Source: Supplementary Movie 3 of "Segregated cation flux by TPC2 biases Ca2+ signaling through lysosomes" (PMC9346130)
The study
TPC2 is a cation channel on lysosomes, permeable to calcium and sodium, with two natural activators, NAADP and PI(3,5)P2. The authors use cell-permeable mimetics, TPC2-A1-N (for NAADP) and TPC2-A1-P (for PI(3,5)P2), alone and together, and measure ion fluxes, calcium signals and lysosome behaviour.

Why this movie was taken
It belongs to a set of three imaging subcellular calcium in wild-type HEK-293 cells, given TPC2-A1-N (Movie 1), TPC2-A1-P (Movie 2) or both (this one, 30 µM each). Cells carry the calcium dye Cal-520 (green, brighter when cytosolic calcium rises); they were also loaded with the calcium buffer EGTA-AM and with caged IP3. TIRF microscopy, so only about 140 nm next to the coverslip is lit. Single panel. A # in the frame marks agonist addition. Acquired at about 50 frames per second; printed clock runs from 0 to 73 s. Scale bar 10 µm.

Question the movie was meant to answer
Does cytosolic calcium near the coverslip change when both agonists are added, and if so where, when and in what form?

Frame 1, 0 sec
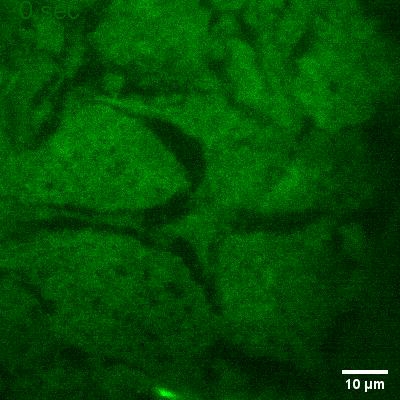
These HEK-293 cells are at rest, before any agonist (no # is shown), holding cytosolic calcium low, normally around 100 nM, by pumping it out of the cell and into the ER. Cal-520 reports this as a dim, fairly even glow across each cell's adherent footprint, with no discrete hotspot within the large footprints. The cells form a nearly continuous sheet, and dark gaps mark where membrane is absent or lifts beyond the TIRF layer; brightness differences between cells may therefore reflect adhesion or dye loading as much as calcium. Small dark spots within footprints are probably dye-excluding organelles or poorly attached membrane. One intense streak at the lower edge could be a locally calcium-rich process or trapped dye; one frame cannot decide.

Lysosomes hold calcium at roughly 0.5 mM, and TPC2 in their membrane can release it. In other work, the NAADP mimetic favours calcium permeation, the PI(3,5)P2 mimetic favours sodium, and lysosomal release can recruit ER IP3 receptors, which calcium itself sensitises. EGTA, a slow buffer, restricts calcium spread between release sites, so local puffs should stand apart. The caged IP3 stays inert unless photolysed. The test is whether joint activation yields local puffs, a cell-wide rise, or both.

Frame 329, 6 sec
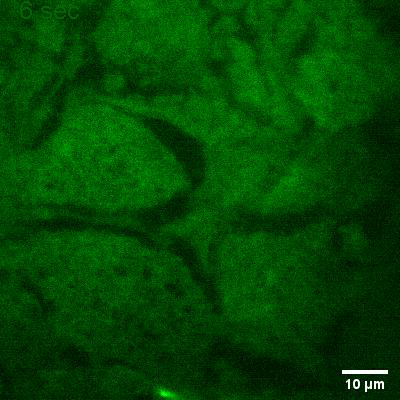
The HEK-293 cells are still at rest, with no # shown, and over these six seconds their pumps keep pace with calcium leak. Cal-520 stays dim and even across every footprint, no cell brightens as a whole, and no new local hotspot stands out. Puffs usually last only tens to hundreds of milliseconds, so a rare spontaneous one could fall between the moments sampled here, but there is no sustained or cell-wide activity. This gives a quiet baseline against which to judge the agonists.

The intense streak at the lower edge keeps its place and roughly its brightness. A single puff would have decayed within a second, so it is more likely trapped dye, or a damaged process with lasting high calcium, than a release event. The footprints and the gaps between them barely change, so cell attachment is steady enough that a later large brightening would be hard to explain by membrane movement.

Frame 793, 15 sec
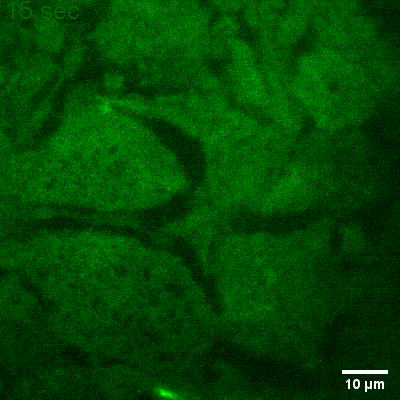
The HEK-293 cells begin releasing or admitting calcium locally almost as soon as the two TPC2 agonists are added: the # flashes at 10 s, and the first puff-like rise follows within about 0.3 s. In the large lower cell, Cal-520 lights up a spot a few micrometres wide at the upper edge at 10.3 s. The same place fires again at 13.6, 14.0 and 14.9 s, each time for about half a second or less, which suggests a fixed channel cluster. An upper cell puffs at 14.8 s, and by 15.8 s a spot about 2 µm wide appears at the tapered edge of the central-left cell, where it meets a neighbour's thin margin. A pointed edge, probably of that neighbour, flickers faintly. Broad footprints stay flat, as expected if EGTA captures calcium before it spreads.

The field was silent before the #, so the timing points to the agonists. Still, 0.3 s is very quick for a drug to enter the cell, so the first puff could be chance or mechanical disturbance. In other work on HEK cells, these agonists evoke local events that survive loss of IP3 receptors, while the combination also recruits those receptors at basal IP3 (PMC10931537). The dye cannot say which channel opened here.

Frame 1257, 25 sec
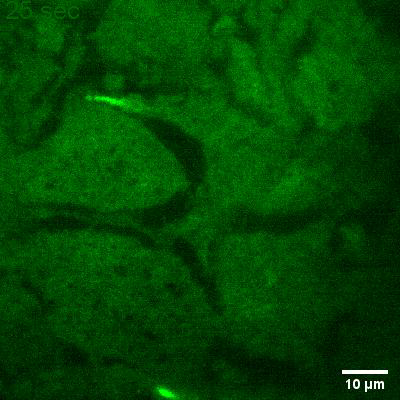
The lower cell's upper edge now releases or admits calcium in a train, and a neighbour's thin margin joins with a longer, stronger rise. After agonist addition, the lower cell fires again at 15.9, 16.8, 17.9 and 18.6 s; its strongest flash more than doubles Cal-520 over about 3.5 µm, and smaller ones continue to 23 s. Brief events returning to one place fit channels in a cluster opening together, closing and recovering.

The central-left cell's spot fades within about a second, and at 18.9 s that cell shows a short, irregular rise in mid-footprint, so it has more than one site. The neighbour's pointed edge flickers through the whole interval.

From about 24.2 s Cal-520 climbs in the thin margin and by 25 s lights a streak about 10 µm long that fades toward the broader part. Calcium probably climbs high there because the narrow volume confines it. The margin was already in view and holds its place, so membrane movement is an unlikely cause. Adjacent footprints stay flat, so there is no cell-wide rise. The intense streak at the lower edge also starts to flicker, so it is unlikely to be only trapped dye. TPC2 activation is the likely trigger for the new activity, but the source of each rise remains unidentified.

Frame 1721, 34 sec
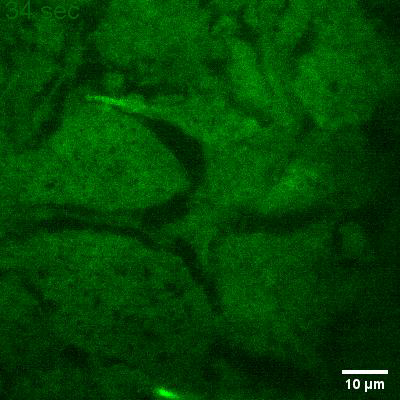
The neighbour's thin margin raises its calcium repeatedly rather than once, which suggests a fixed, re-firing site. Cal-520 there falls from its 25 s peak to near rest by 26.7 s, rises again from 29.1 to 30.9 s and again from 33.1 s, each time to a large fraction of the first peak. Each rise lasts one to two seconds, far longer than a single puff, so channels there probably reopen in turn before pumps and EGTA clear the calcium. Clustered ER IP3 receptors fire repeatedly from fixed places in other HEK work (PMC5702060); entry through the margin's membrane remains possible.

An upper-right cell joins in a different style: brief flashes at 27.1, 29.2–29.8 and 31.0 s, the strongest more than doubling Cal-520 over about 4 µm and clearing within tenths of a second. The right-hand cell gives its first small spikes at 30.9 and 31.9 s. A small patch in an upper cell stays modestly raised, on and off, until about 33 s. The central-left cell's tapered edge fires weakly, for example at 28.8 s while the margin is still dim, so the two sites probably release separately. Most footprints stay flat, so EGTA still contains each rise during this post-agonist activity.

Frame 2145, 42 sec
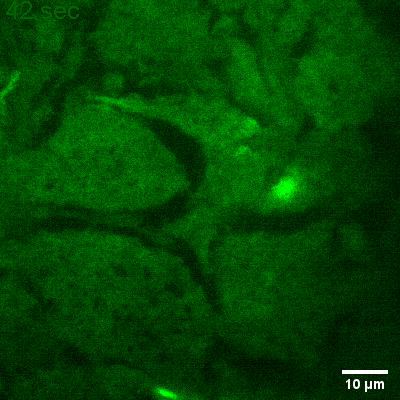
Calcium release or entry has spread to more sites and grown stronger, yet most rises stay local. The right-hand cell's site fires sharply at 37.4 s, repeatedly from 38 to 41 s, then climbs from about 42 s to a bright core about 5 µm wide with a dimmer halo. That spread suggests several neighbouring channel clusters firing together, or one strong release partly outrunning EGTA. At 38.6 s an upper-right cell flashes and clears within half a second, and at 39.7 s the lower cell puffs a few micrometres from its earlier site.

The pointed edge changes from flickering to a rise that holds from 38 s with brief dips, and a second spot nearby joins it around 39.5, 40.5 and 42 s. The thin margin fires twice more, at about 37–38 and 40–41 s. A narrow process at the far left flashes at 38.4 and 40 s, then stays raised from 42 s. These outlast a single puff, so release or entry there is probably repeated or sustained.

The neighbour's broad footprint rises by about 5% from 38 to 42 s, a hint that some calcium escapes EGTA. The step-up comes nearly 30 s after agonist addition, as expected if calcium and partial buffer filling gradually sensitise release; slow agonist entry is another possibility.

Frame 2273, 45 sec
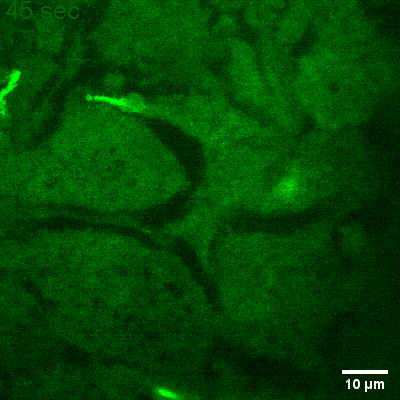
The HEK-293 cells now release or admit calcium most strongly in their thinnest parts, while several earlier sites ease. The neighbour's thin margin is close to rest until 44.6 s, then flares along its whole length within about 0.7 s, the latest in a series of such rises. That speed suggests channels opening together, with the tiny volume concentrating the calcium. The narrow process at the far left was already raised, steps up at about 43.4 s, and jumps again at 45.3 s together with the margin. Both also rose around 40 s, so a shared trigger is possible, but their earlier steps differ and few coincidences prove little.

The right-hand cell's site falls from its 43 s peak to a low level by 43.7 s but never returns to baseline, and spikes again at 45 s: repeated release on top of a lingering rise fits better than one long event. The pointed edge stays raised, peaking near 44 s, and shuts off at 44.7 s; its companion spot ended at 43.2 s. The lower cell's upper edge gives three weak flickers between 44.0 and 44.8 s. Most broad footprints stay flat, so EGTA and pumps still contain each rise about 35 s into agonist exposure.

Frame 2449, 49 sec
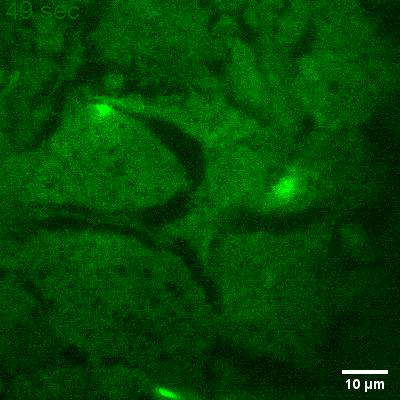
The thin margin's calcium now rises further toward the cell body before it clears. At 45.4 s Cal-520 is brightest along the slender tip; by about 46.7 s the broader base is intense and a weaker glow extends beyond it, then both fall almost to resting level by 48.4 s. Diffusion from the tip or recruitment of channels nearer the body could do this. Lasting nearly three seconds, it is probably sustained or repeated release, with local EGTA perhaps partly saturated. The far-left process peaks at 45.8 s and declines more gradually.

As the margin quiets, the central-left cell's tapered edge fires close to its earlier site: dark at 48.6 s, it has a bright core and short halo by 48.9 s, far stronger than its previous flickers. This supports a re-firing site separate from the margin. The right-hand cell's site spikes at 46.7, 47.2 and 48.2 s and once more at 48.9 s, with partial clearance between. The upper-right cell gives another strong flash at 46.5–46.9 s, and the pointed edge flashes at 46.2 s and stays raised from 47.2 s.

Most broad footprints stay nearly flat. Nearly 39 s after the agonists, activity is still built from local sites, now with longer and larger openings at some of them.

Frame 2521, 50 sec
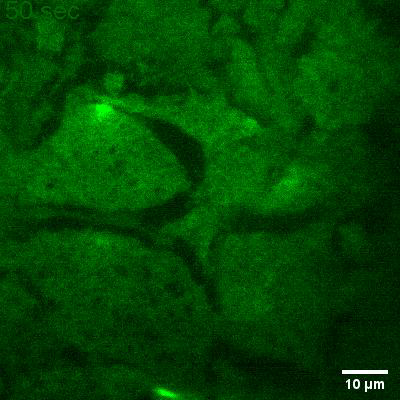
The central-left cell now sustains calcium release or entry at its tapered edge instead of giving a brief puff. Cal-520 stays bright there for the whole 1.4 s or so, and the halo widens: it is up by nearly 20% a few micrometres away but only about 3–6% across the rest of the footprint, the far parts starting later. Release or entry is probably outpacing local EGTA, so some calcium escapes inward. The rise weakens steadily with distance, so this is not a regenerative wave.

A small rounded patch beside the tapered edge brightens by nearly 20% between 49 and 50 s, and a patch at the upper left steps up at about 49.6 s. Their timing suggests contact or continuity with the central-left cell, though independent firing is possible.

The right-hand cell's site behaves differently: it falls over about 0.6 s, refires, then drops sharply within about 0.15 s. Fast clearance between bursts fits channels closing together while buffer and diffusion remove calcium. The pointed edge pulses several times a second, and the lower cell's upper edge flickers faintly, as before. These differing rhythms suggest local control at each site, about 40 s after agonist addition.

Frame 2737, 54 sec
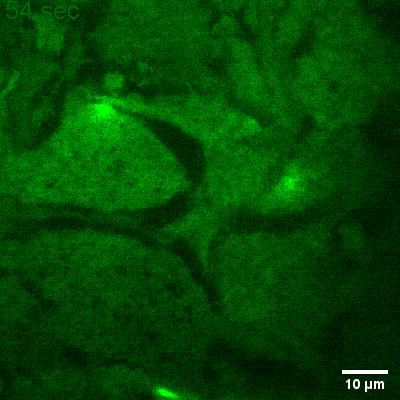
The central-left cell keeps its tapered edge active, and calcium is now rising slowly across the whole footprint. Cal-520 at the edge dips near 50.6 and 51.8 s but never clears, then strengthens by 54.5 s. Meanwhile the footprint climbs without a moving front, reaching about 10–18% above its level before this site ignited. Channel clusters probably reopen in turn while EGTA fills, so calcium leaks inward; diffusion fits better than a wave. The rounded and upper-left patches stay raised and climb again from about 53 s.

At 50.4 s another thin process flares where the neighbour's body extends between the lower and lower-right cells. Its tip lights first, the glow reaches the broader base within about half a second, and it fades by about 51.5 s, as expected if calcium released in a narrow tip spreads toward the body.

The thin margin flares at 51 s and decays over two to three seconds, without a matching peak in the tapered edge, which supports separate sources. The far-left process jumps at 51.0 s, within about 0.15 s of the margin; this repeats the coincidence at 45 s, so a shared trigger is plausible but unproven. The right-hand cell's site peaks near 51.8 s, collapses within about 0.2 s, then rebuilds by 54 s, as expected if its channels recover and reopen.

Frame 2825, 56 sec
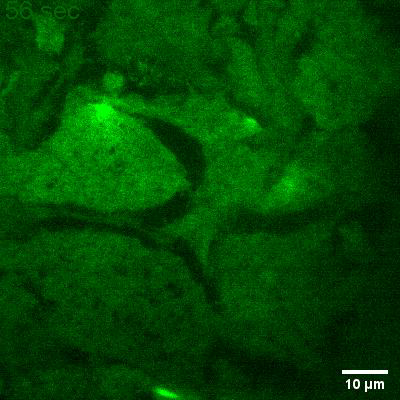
The central-left cell is turning its long local release into a cell-wide calcium rise. The tapered edge has stayed active for over seven seconds and is now so bright that the display is near its ceiling, so its true peak cannot be read. Cal-520 keeps climbing through the rest of the footprint, from roughly 10–18% to 16–28% above its earlier level, strongest near the source and without a front. Calcium is probably leaking past partly filled EGTA, though diffuse release elsewhere may add to it. The rounded and upper-left patches climb over the same seconds, so they may be connected to this cell or respond to the same signal.

The pointed edge changes from pulses to a steadier rise: after a brief dip at 54.9 s it stays bright for more than a second, to 56.4 s. Openings may be following one another before calcium clears. The right-hand cell's site does the reverse, collapsing by 55.2 s, refiring once at 55.5 s, then falling to a lingering glow. The two briefly alternate, but so few cycles prove no coupling. The lower cell's upper edge puffs weakly near 55.7 s, while the far-left process and thin margin change little.

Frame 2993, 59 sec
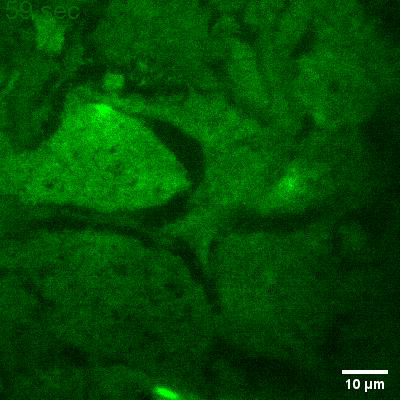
The central-left cell completes the first clear cell-wide calcium rise in this movie. Cal-520 has climbed across its adherent footprint since the tapered edge ignited at 49 s, and levels off at about 58–60 s, some 20–30% above the earlier level, including the opposite corner. The source itself peaks near 57 s and then starts to shrink toward a small core. No front crosses the cell, so calcium probably spreads from the long-active source as EGTA fills. Diffuse release elsewhere may add to it: in other work on HEK cells, puffs subside while a more even release sustains the global signal (PMC7253181). The stable outline argues against membrane movement.

The rounded patch peaks with the source at about 57.5 s and the upper-left patch about a second later, so they follow this cell closely. Other neighbours show no comparable rise. In other work, the agonist pair evokes local and then global calcium signals that draw heavily on ER calcium (PMC10931537), and the order here fits that, though the dye cannot name the store.

The pointed edge stays raised to about 57 s, dips, fires again until 58.5 s and falls quiet. The right-hand cell's site fires at 57.1 and 57.4 s, then rebuilds to 59.4 s, so their brief alternation does not hold.

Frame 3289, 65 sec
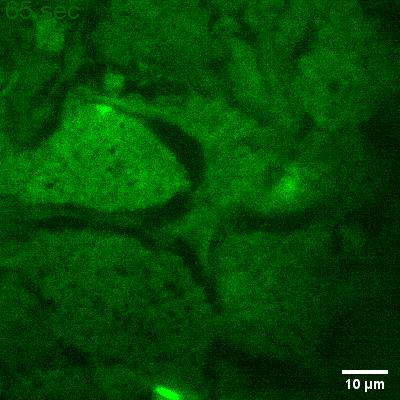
The central-left cell now holds its cell-wide calcium rise as a near-plateau, so release or entry is roughly balanced by pumping. Cal-520 stays raised across the footprint for about six seconds, sagging only slightly at the end, and fairly even beyond the small, persistent core at the tapered edge. With EGTA probably partly filled, that source may suffice, but diffuse release or entry elsewhere could help. Most neighbours do not follow, so the plateau stays largely within this cell and the two patches beside it.

The thin margin fires again: quiet at 60 s, it rises from 61 s, stays high with a second peak near 63 s, and clears by about 64 s. The central-left footprint shows no matching step, which again supports separate sources.

The right-hand cell's site changes from sharp bursts to a lingering glow with smaller fluctuations, perhaps because its channels or store are partly run down. In the lower-right cell, a new site a few micrometres wide fires at 64.5 s and again by 65.4 s. The intense streak at the lower edge swells to about three times its early bright area by 64 s, so it probably is a living process with rising calcium; movement into the TIRF layer could look the same. Fresh sites are therefore still being recruited more than 50 s after the agonists.

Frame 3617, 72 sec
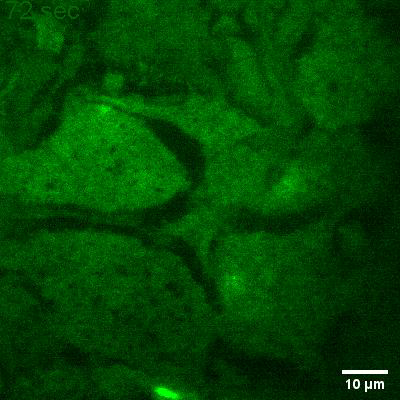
The central-left cell is slowly clearing its cell-wide calcium rise. Cal-520 declines gently across the footprint over these seven seconds but stays above the early baseline, and the core at the tapered edge shrinks to a faint point. With that source weakening, pumping probably now slightly exceeds release or entry; some dye bleaching could add to the decline.

The lower-right cell becomes the newest active site. Its spot flickers several times between 66 and 68 s, builds to a peak near 69 s, nearly disappears at 70 s and rises again through 71–72 s. Repeated firing in one place supports a fixed channel cluster. Around it, that cell's footprint brightens by roughly 10%, so part of the calcium is escaping EGTA there too. The right-hand cell's site dips near 69 s and recovers by 70–71 s, before easing again, while the thin margin rises modestly around 70 s.

Near the movie's end, calcium signals are mostly local, with one largely single-cell global rise. That is a mixed response a minute after both TPC2 agonists were added, in which cells differ widely in when, where and how strongly they respond.

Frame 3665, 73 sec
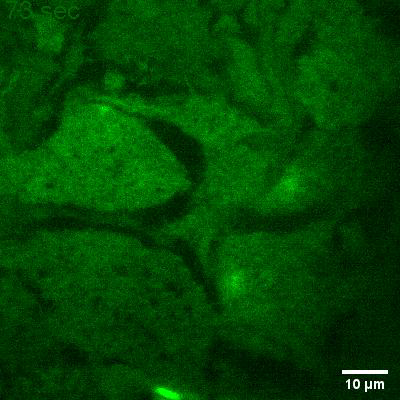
The lower-right cell is still releasing or admitting calcium repeatedly at its fixed site as the movie ends. Cal-520 there stays raised, weakens to a diffuse patch late in the 72nd second, then regains a bright core within about 0.2 s. So quick a recovery probably means some channels in a cluster closed while others soon opened, rather than the calcium store emptying and refilling. The right-hand cell's site fluctuates more weakly and is low just as the lower-right spot recovers, which fits local control but proves little over one second.

The central-left cell changes little: its footprint stays above the early baseline and its faint core persists, so clearance takes many seconds.

Over the whole movie, the field is silent until the agonists arrive at 10 s. Calcium then rises as repeated local events at fixed sites, grows stronger after about 38 s, and in one cell becomes global. The timing supports TPC2 activation as the trigger, but these frames cannot separate lysosomal release from ER release or entry, or show that every event needs TPC2.

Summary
HEK-293 cells keep cytosolic calcium low by pumping it out of the cell and into the ER. Calcium rises when channels in lysosomes, ER or plasma membrane open faster than pumps and EGTA can remove it. Cal-520 is dim and quiet for the first 10 s. Both TPC2 agonists are added at 10 s (a brief #), and the first local rise follows about 0.3 s later at the lower cell's upper edge, which fires in a train until about 23 s. A neighbour's thin margin fires from 24 s and repeats every few seconds; an upper-right cell flashes from 27 s. These repeats suggest fixed channel clusters. From about 38 s more sites join and some stay active for seconds, including a right-hand cell, a pointed edge and a far-left process. At 49 s the central-left cell's tapered edge ignites and stays active; calcium then climbs across that whole footprint for about nine seconds, levels off at 58–62 s and declines slowly, still above baseline at 73 s. EGTA probably filled near the source, letting calcium spread, perhaps with diffuse release elsewhere. A lower-right cell fires from 64 s to the end.

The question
Yes, with limits. Calcium near the coverslip changes after both agonists are added: no local event is found in the 10 s before, and dozens follow. They occur at a few fixed sites, often thin processes or tapered edges (15, 25, 45 s), and strengthen after about 38 s; one large cell adds a footprint-wide rise (59 s). So both local and global forms occur. In the companion movies, the same search found 83 local events here, 31 with TPC2-A1-N alone and 2 with TPC2-A1-P alone, none before 10 s. That fits a stronger joint effect, but each is one field with different cells, so synergy is not proven. In other work, tuffs evoked by TPC2-A1-N survive loss of IP3 receptors, whereas the pair recruits those receptors (PMC10931537); another study finds TPC2-A1-N raising calcium, largely from ER, even without TPCs (PMC12446622). Cal-520 cannot tell lysosomal release from ER release or entry.

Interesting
1. The central-left site goes from brief puffs (15 s) to sustained activity (49 s) before its cell's global rise, which weakens and lags with distance from it. Local release may drive the global signal once EGTA fills, or may only precede it. The order is clear, the cause uncertain. Vary EGTA loading, remove external calcium, or use TPC2- or IP3-receptor-null cells.

2. Several strong sites lie in thin margins or processes; at 50.4 s one lit at its tip and spread toward the body. Small volume may concentrate calcium, or channels may cluster there; I am moderately confident of the pattern, though the right-hand and lower-right sites lie in broader footprints. Measure calcium relative to an inert volume dye, with lysosomes and IP3 receptors tagged.

3. A rounded patch beside the central-left cell and one at the upper left step up within about a second of its ignition and peak within about two seconds of its source. They could belong to that cell, be coupled to it, or respond to something it releases. The timing is clear, the link unknown. Trace membranes, then block gap junctions or degrade extracellular ATP.

